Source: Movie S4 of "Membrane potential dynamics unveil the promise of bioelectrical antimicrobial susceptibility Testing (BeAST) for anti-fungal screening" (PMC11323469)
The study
The authors apply a brief electric stimulus to Saccharomyces cerevisiae on agarose pads, follow membrane potential with fluorescent dyes, and ask whether the response relates to the cells' capacity to proliferate.

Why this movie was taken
It compares UV-exposed and unexposed cells in one field. Haploid W303-background cells lie in the gap between gold electrodes. Before filming, only the central region received UV-violet light for 60 s; cells were then incubated for 20 min. The stimulus is 2.5 s of AC (100 Hz, ±1.5 V); its exact frame is not marked. The dye is ThT, a positively charged membrane-potential indicator. The colours appear to match the paper's log-scale map of ThT intensity relative to the start, I(t)/I0: green is an increase (read as more negative potential), blue a decrease (less negative), black between. Single panel; the caption's figure reference is ambiguous. Printed clock 0.00 to 19.83 min, about 5 s per frame; scale bar 20 µm.

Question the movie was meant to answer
How does the ThT signal change over time after the electric stimulus in UV-exposed and unexposed cells, if at all?

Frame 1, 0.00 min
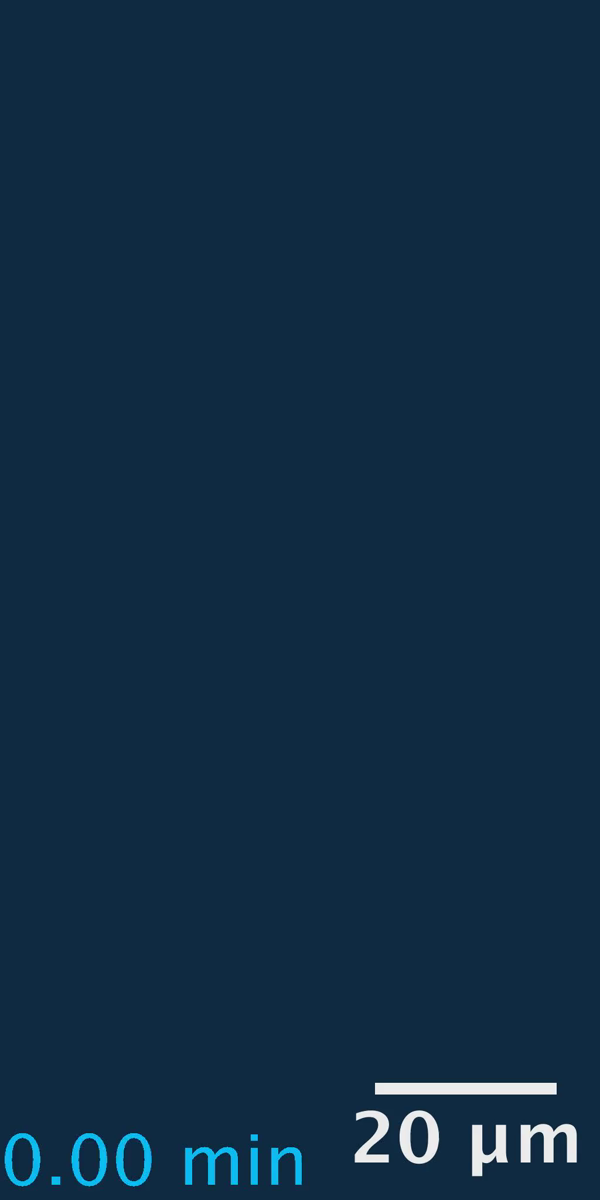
Budding yeast cells hold their interior electrically negative mainly because the plasma-membrane proton pump Pma1 spends ATP to export H⁺. Potassium uptake through Trk1/Trk2 and outward K⁺ flow through channels such as Tok1 also shape the voltage. ThT, a permeant cation, accumulates more in more negative cells, although in yeast it may also report mitochondrial potential, and its redistribution lags behind the voltage itself. The brief AC field should perturb the membrane for only seconds, so any change lasting minutes would reflect the cells' own channels, pumps and energy supply. In *Bacillus subtilis*, earlier work found that a similar pulse hyperpolarises proliferative cells but depolarises UV-inhibited ones. Here the centrally exposed cells have had 60 s of UV-violet light, which probably damaged DNA and, through photo-oxidation, membranes and respiration. Their unexposed neighbours share the same pad, dye and stimulus, and so serve as an internal control.

At 0.00 min the cells are at their reference state. Each point is divided by its own starting ThT intensity, so the field is uniform by construction and neither cell outlines nor the exposed zone can be seen. This uniformity does not mean the two groups have equal resting potentials: UV may already have shifted the exposed cells during the 20 min incubation, and this ratio would hide it.

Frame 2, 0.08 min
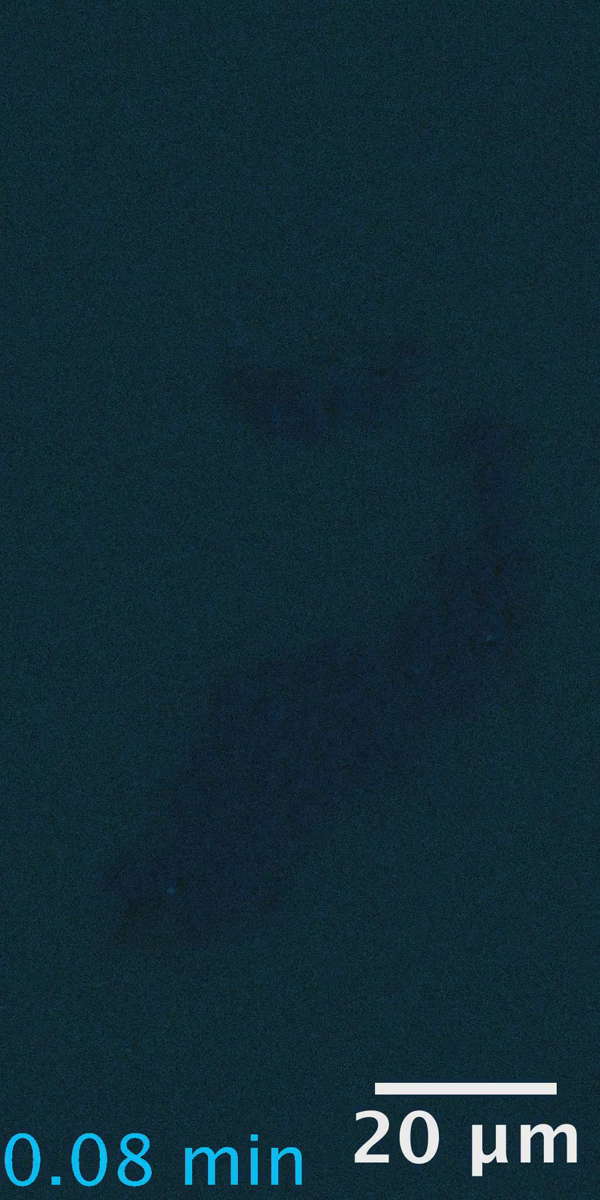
The yeast have barely shifted in these first 5 s. Pad and cells alike edge up by a small step, which points to illumination or free dye rather than membrane potential. The cells that now emerge, in the main cluster, its arm and the short upper row, sit at or slightly above their starting ratio, so nothing yet suggests that they are losing dye.

Only these groups emerge, and they do so partly because their ratio is less grainy than the pad. A smoother ratio means more light at the start, so these cells probably already held more ThT than any others in the field, which are still indistinguishable from pad. UV exposure could have left them loaded in this way, through a shifted potential or a leakier membrane that lets dye in to bind. In the authors' earlier bacterial apparatus the pulse followed ten camera exposures (PMC6511025). If the same trigger was used here, these cells have not yet been stimulated.

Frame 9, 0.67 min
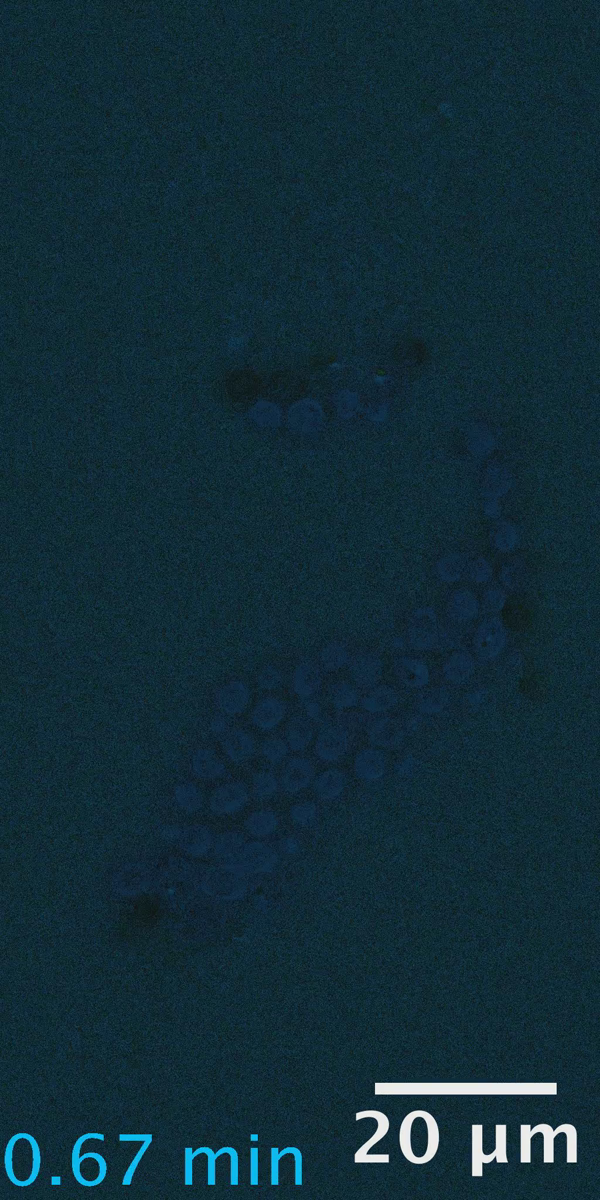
The central yeast slip back from their small initial rise to about their starting ratio, and the drift now follows individual cell bodies in the main cluster and along its arm. The pad stays nearly steady, so lamp drift alone is an unlikely cause. Slow bleaching of cell-bound ThT, or a slight leak of the cation as the interior becomes a little less negative, would both fit. The cell outlines sharpen and fade between frames, so small focus shifts contribute and their crispness is not a measure of voltage.

A few small patches at the cluster edges, above the upper row, at the lower tip and beside the arm, have become darker than their neighbours. On this map the starting ratio lies just on the loss side of the darkest shade, so these border cells are gaining a little ThT. That is a first sign of heterogeneity, and it probably precedes the pulse: nothing abrupt has happened in any group. Cells farther out still cannot be told from the pad.

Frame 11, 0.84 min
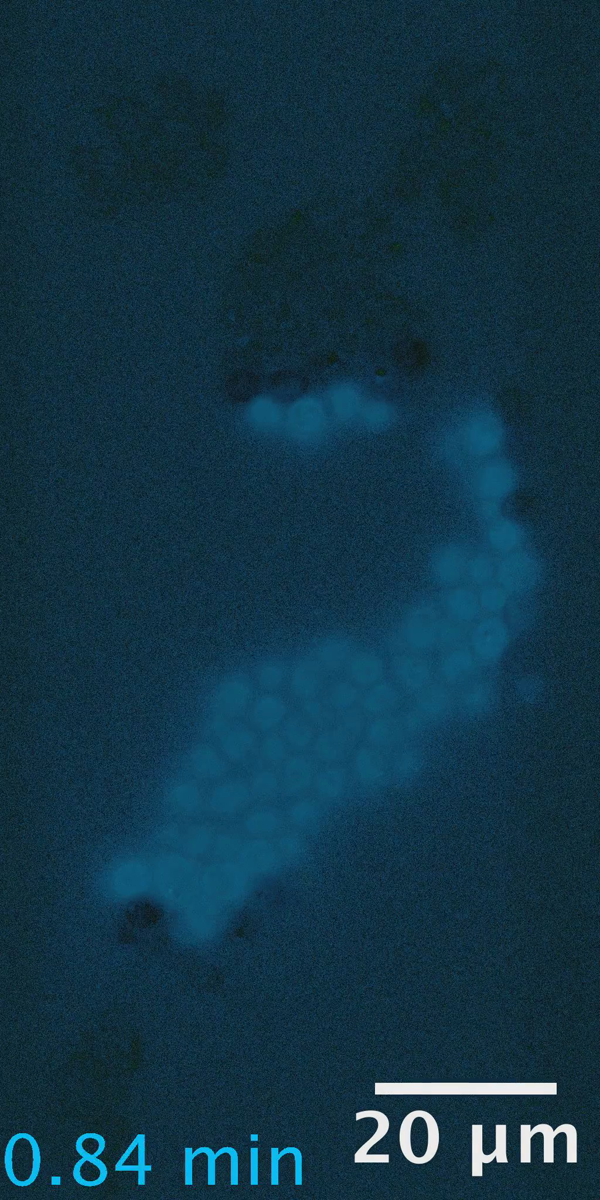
Every cell of the central group abruptly loses ThT signal between 0.67 and 0.84 min, far more steeply than the earlier drift. The drop starts along the arm and its adjoining flank, then takes in the rest of the main cluster, its lower tip and the short upper row. The pulse probably arrives here: in the paper's separate recording of proliferative yeast, ThT dips by roughly 7% between these same two clock readings, and the earlier bacterial apparatus fired after ten exposures (PMC6511025). The field could briefly depolarise these cells through cation entry or transient membrane permeability, letting ThT escape. The pad dims too, so some of the change is not cellular, but the central fall is several times larger. Blur could add a little; however, the dip in the proliferative recording occurs without loss of sharpness.

The border patches fall less, or not at all, beside their falling neighbours. Groups farther out now stand out because they do not follow the pad down. The same pulse therefore seems to act very differently on central and outer cells, which fits UV-exposed cells in the centre, although the exposure boundary is not marked.

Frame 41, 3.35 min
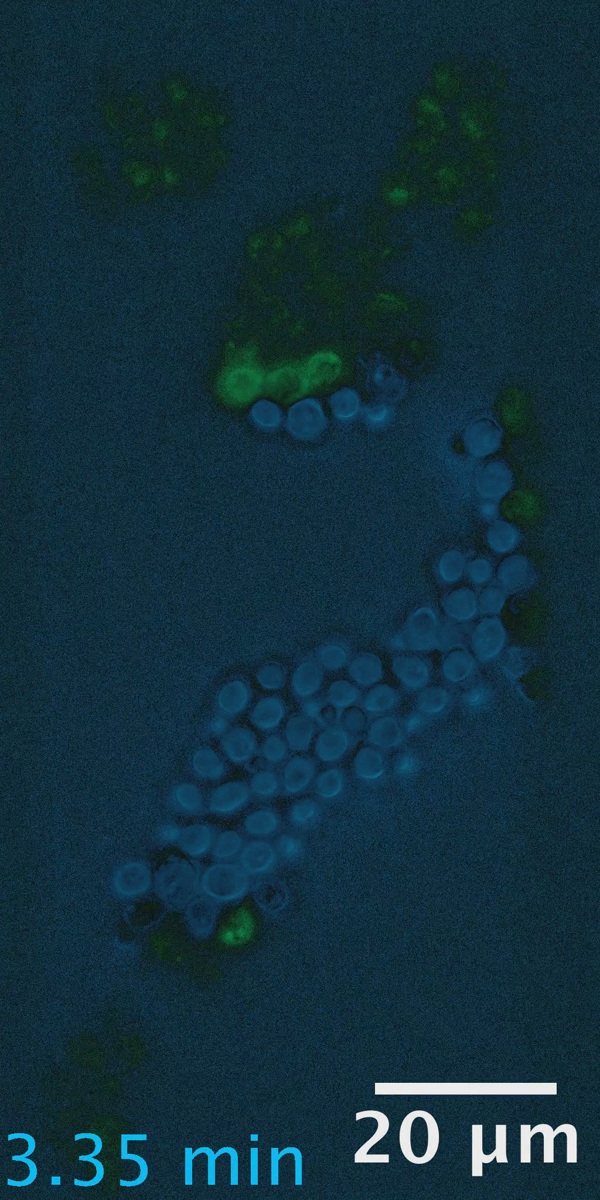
The yeast now separate into two responses. In the outer groups, ThT starts to gather almost at once: puncta rise above baseline by about 1.0 min, some 10 s after the sharp central drop, and multiply afterwards. These puncta are probably mitochondria, where ThT collects in glucose-fed yeast (PMC10532974). Unstimulated drift is a weaker explanation, because these groups were flat before the drop. The central cells regain a little under half of their loss by about 2 min, then stop recovering and begin to slip again by 3.35 min. A brief voltage change followed by partial re-uptake would fit, with a lasting deficit from mild depolarisation or bleaching.

Border cells are staggered. One at the lower tip rises by about 1.25 min, three bordering the upper row climb between about 1.3 and 2 min and are still rising, and others remain below their start. Slow hyperpolarisation, perhaps through K⁺ efflux or stronger H⁺ pumping, could draw in dye, but damaged membranes could also admit it. The pattern suits unexposed cells outside and UV-exposed cells centrally, though the boundary remains inferred.

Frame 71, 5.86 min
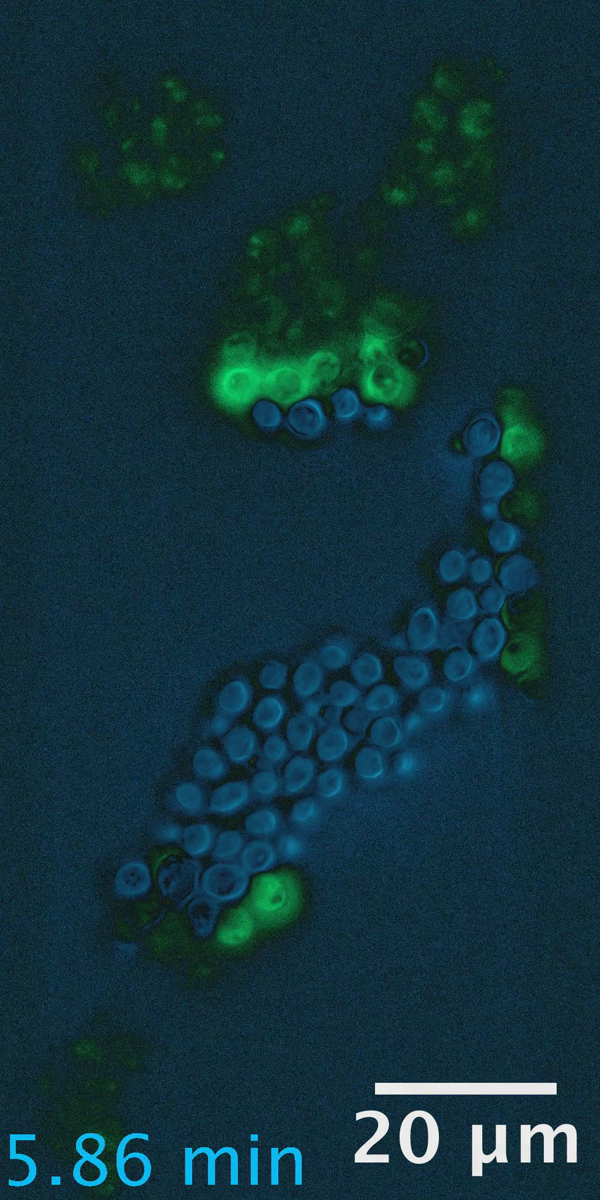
More yeast along the cluster's margin switch to accumulating ThT, one after another. A cell at the end of the upper row passes from below its start, through baseline near 4.2 min, to a strong gain by 5.4 min. A second lower-tip cell climbs out of its deficit, crosses its start near 3.5 min and fills steeply from about 4.6 min, and cells on the arm's outer flank rise unevenly. A deficit after the sharp drop therefore does not fix a cell's later response.

Delayed hyperpolarisation could drive this uptake. However, such staggered, steep filling minutes after a seconds-long pulse could also mean that damaged membranes are admitting dye, which then binds inside. The upper-row cell fills around a compartment that lags, perhaps its vacuole.

The outer groups gain more gently, their puncta now sitting in a faint whole-cell signal. Most central cells slip further below their start while the pad is steady, so the loss belongs to the cells. UV-impaired pumping or K⁺ efflux could let dye leak, and bleaching of dye already bound before filming would look the same.

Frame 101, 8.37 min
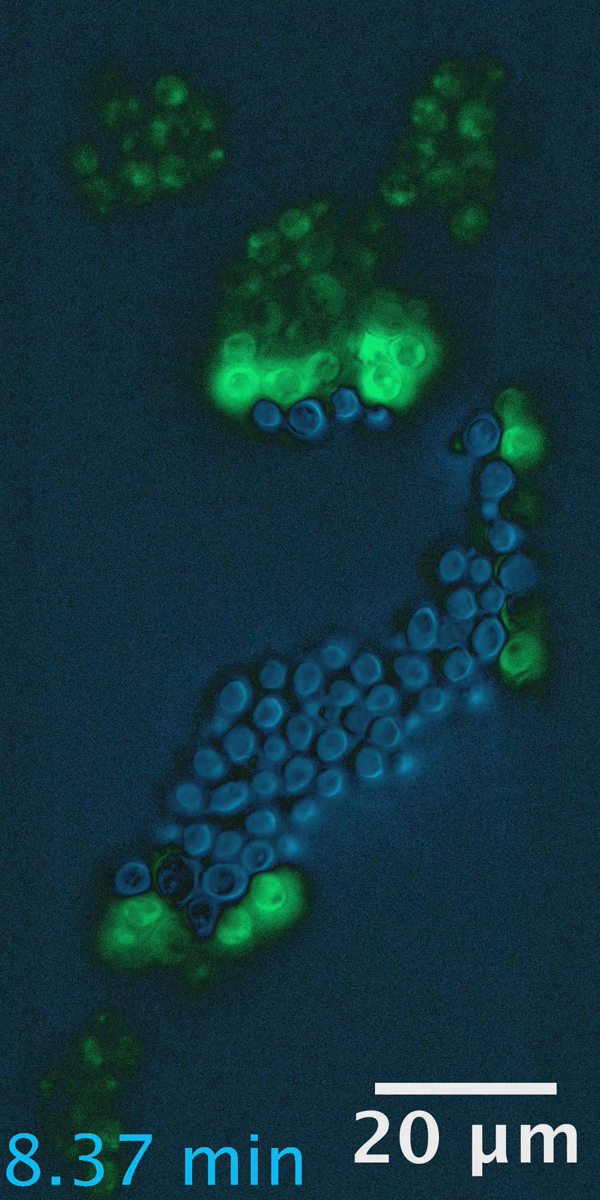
More border yeast switch to high ThT, and the newest converts show how a cell fills. Beside the upper bright cells, a cell barely above its start at 5.86 min gains dye from about 6.7 min and is strongly loaded by 8 min. Its periphery leads and a rounded interior, perhaps the vacuole, catches up. Two cells on the other side of the lower tip begin to fill at about 6.5 min and are still climbing. Most earlier fillers are also still gaining, whereas a small cell in the upper row and one on the arm's flank have paused at a partial gain, so filling may proceed in stages.

The steepest gains hug the central cluster, while distant groups rise only gently. This makes it uncertain that strong gain marks healthy unexposed cells: scattered light at the exposure edge may have given these cells a partial dose, delaying membrane failure and dye binding. Sustained hyperpolarisation remains possible. Most central cells lose more signal even where they touch bright neighbours, so uptake does not simply spread. A few at the lower end differ, their interiors creeping back toward the starting ratio.

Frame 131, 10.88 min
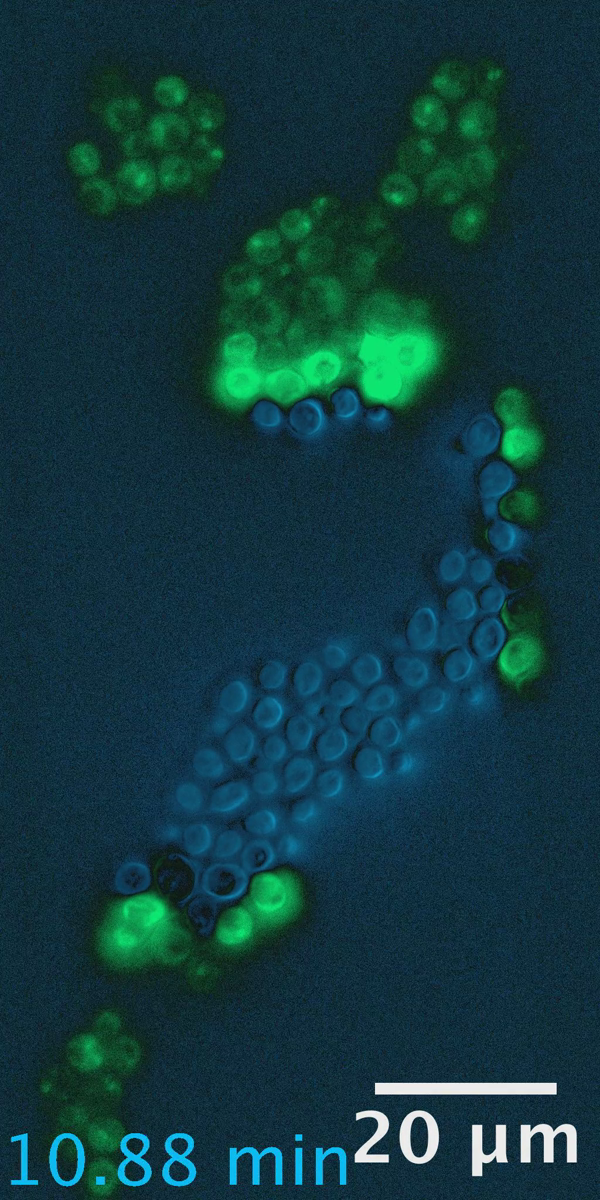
The yeast outside the central zone keep accumulating ThT, but in two ways. The distant groups rise slowly and almost together, and their puncta are now set within clearer whole-cell signal. A sustained shift to more negative plasma-membrane potential would do this; so would dye released from mitochondria into the cytosol, since uncoupling yeast mitochondria greatly raises ThT fluorescence (PMC10532974). Border cells still fill one at a time. The small upper-row cell, paused at a partial gain since about 5 min, fills in a second step from about 9 to 10.5 min, its periphery ahead of a rounded interior that is probably its vacuole.

On the arm's outer flank, a cell well below its start at 8.37 min rises past that level by 10 min, so a long deficit is still reversible there. A small focus step near 9 min falls in this climb but does not account for its length. Strong gainers now trace a rounded rim above, beside and below the central cells, as the edge of a light spot would. This strengthens the inference that rim cells were partly dosed. Most central cells keep a clear deficit.

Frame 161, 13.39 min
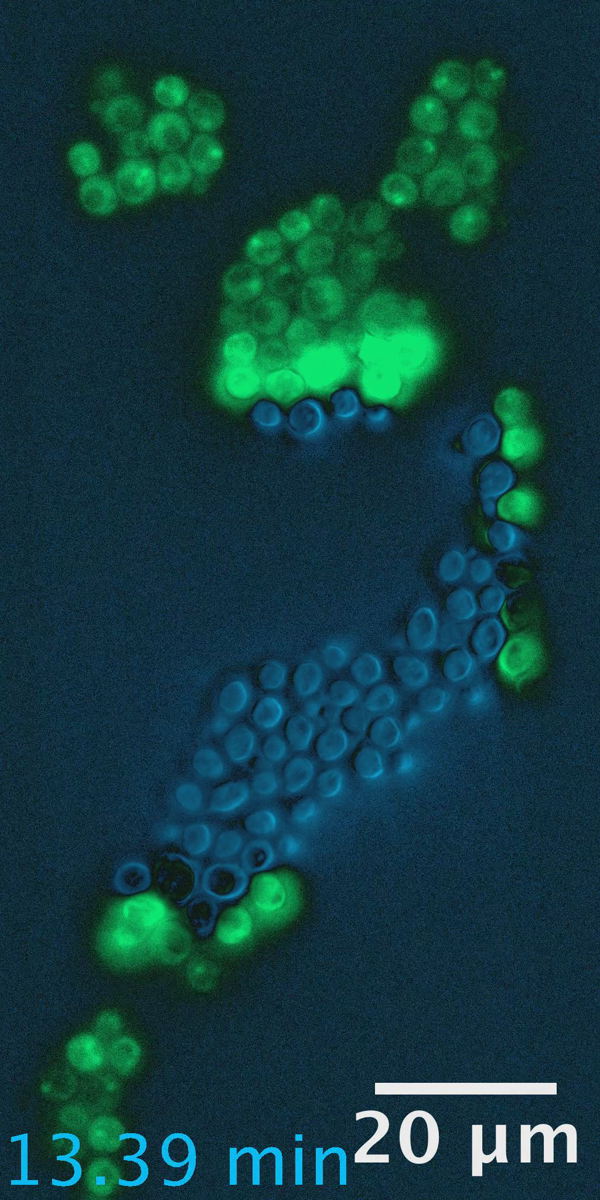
The outer yeast keep loading ThT while most central cells lose still more, so the two states diverge from both sides. The typical central cell now sits further below its start than in the sharp early drop, although the pad has been steady since about 1.5 min. Continuing leak from depolarised cells or slow bleaching of bound dye would fit. The distant groups brighten steadily and nearly in step, with more of each cell body standing out around the puncta.

Rim cells continue to convert individually. On the arm's outer flank, a cell that had paused at a small gain for several minutes fills strongly by about 12.5 min, while two flank cells below it stay only slightly above start. In the upper row, the small cell's lagging interior becomes nearly as bright as its periphery by about 12 min. Intact yeast vacuoles exclude ThT (PMC10532974), so dye binding after a barrier fails, or overlying cytosolic glow, is likelier there than simple hyperpolarisation. The lower-tip fillers rise only a little. A few central cells just above them hold interiors near or slightly above start, so the boundary between responses is graded there.

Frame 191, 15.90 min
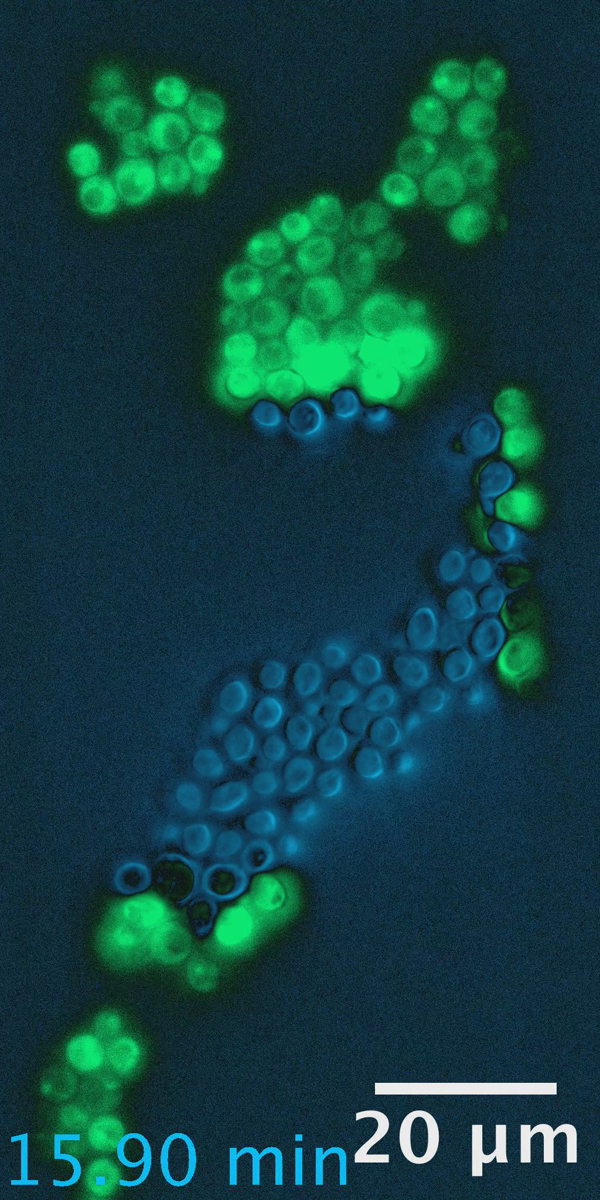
The distant, probably unexposed yeast continue to load ThT slowly and almost in step, with no sign of relaxing many minutes after any seconds-long pulse. Several show a loaded cell body around a dimmer rounded interior, probably the vacuole. Cytosolic uptake that spares the vacuole suits an intact cell drawing in a cation by its negative potential. It does not show that the pulse caused the rise, because slow dye equilibration or repeated excitation light could do the same.

No new upper-rim cell clearly converts, so recruitment there appears to be slowing. At the lower tip, the earliest filler, nearly level for several minutes, jumps to the display ceiling at about 15 to 15.5 min. Such a second, abrupt step is easier to explain by a failing internal or surface barrier than by a gradual voltage shift. The brightest upper rim cells are also near the ceiling, so further gain could be hidden. The two flank cells stay slightly above start. Most central cells lose a little more signal, so they are not in a fixed state: bleaching, or dye leaving weakly polarised cells, is still under way.

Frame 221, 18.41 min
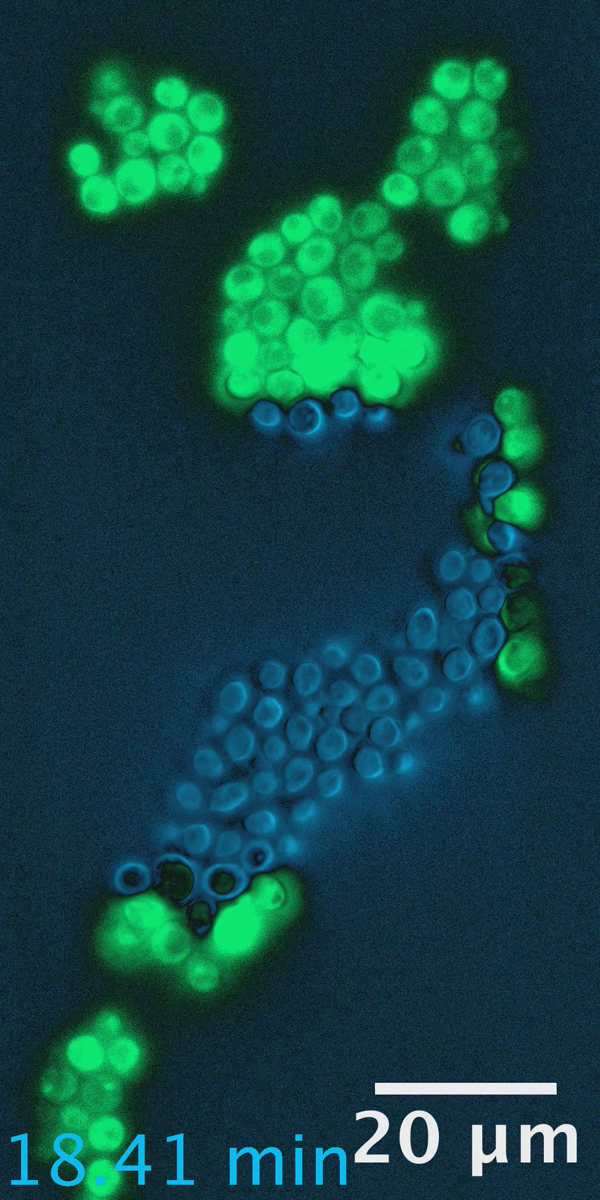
The yeast outside the central zone are still accumulating ThT with no sign of recovery, and several cells in the distant groups now approach the gain of the rim cells. The rim is therefore set apart less by how strongly its cells gain than by their abrupt, cell-by-cell onset. Gradual filling around dimmer, rounded interiors still suits intact cells with a more negative potential, but it could also be slow dye equilibration. Neighbours in the upper group load unequally, so uptake probably depends on each cell's own pumping, permeability or vacuole size as well as light dose.

The filler beside the lower tip brightens to the ceiling over more of its body and a cell at the upper group's edge reaches it too, which would hide later gain. Outer lower-tip cells climb steadily. Most central cells sink slightly further, but a few at the lower end gain: the interiors of two touching or near loaded fillers pass above their start at about 16 to 16.5 min, inside rims that remain below. Late uptake in partly dosed cells, or dye moving from surface to interior, could do this, with focus contributing to the ring.

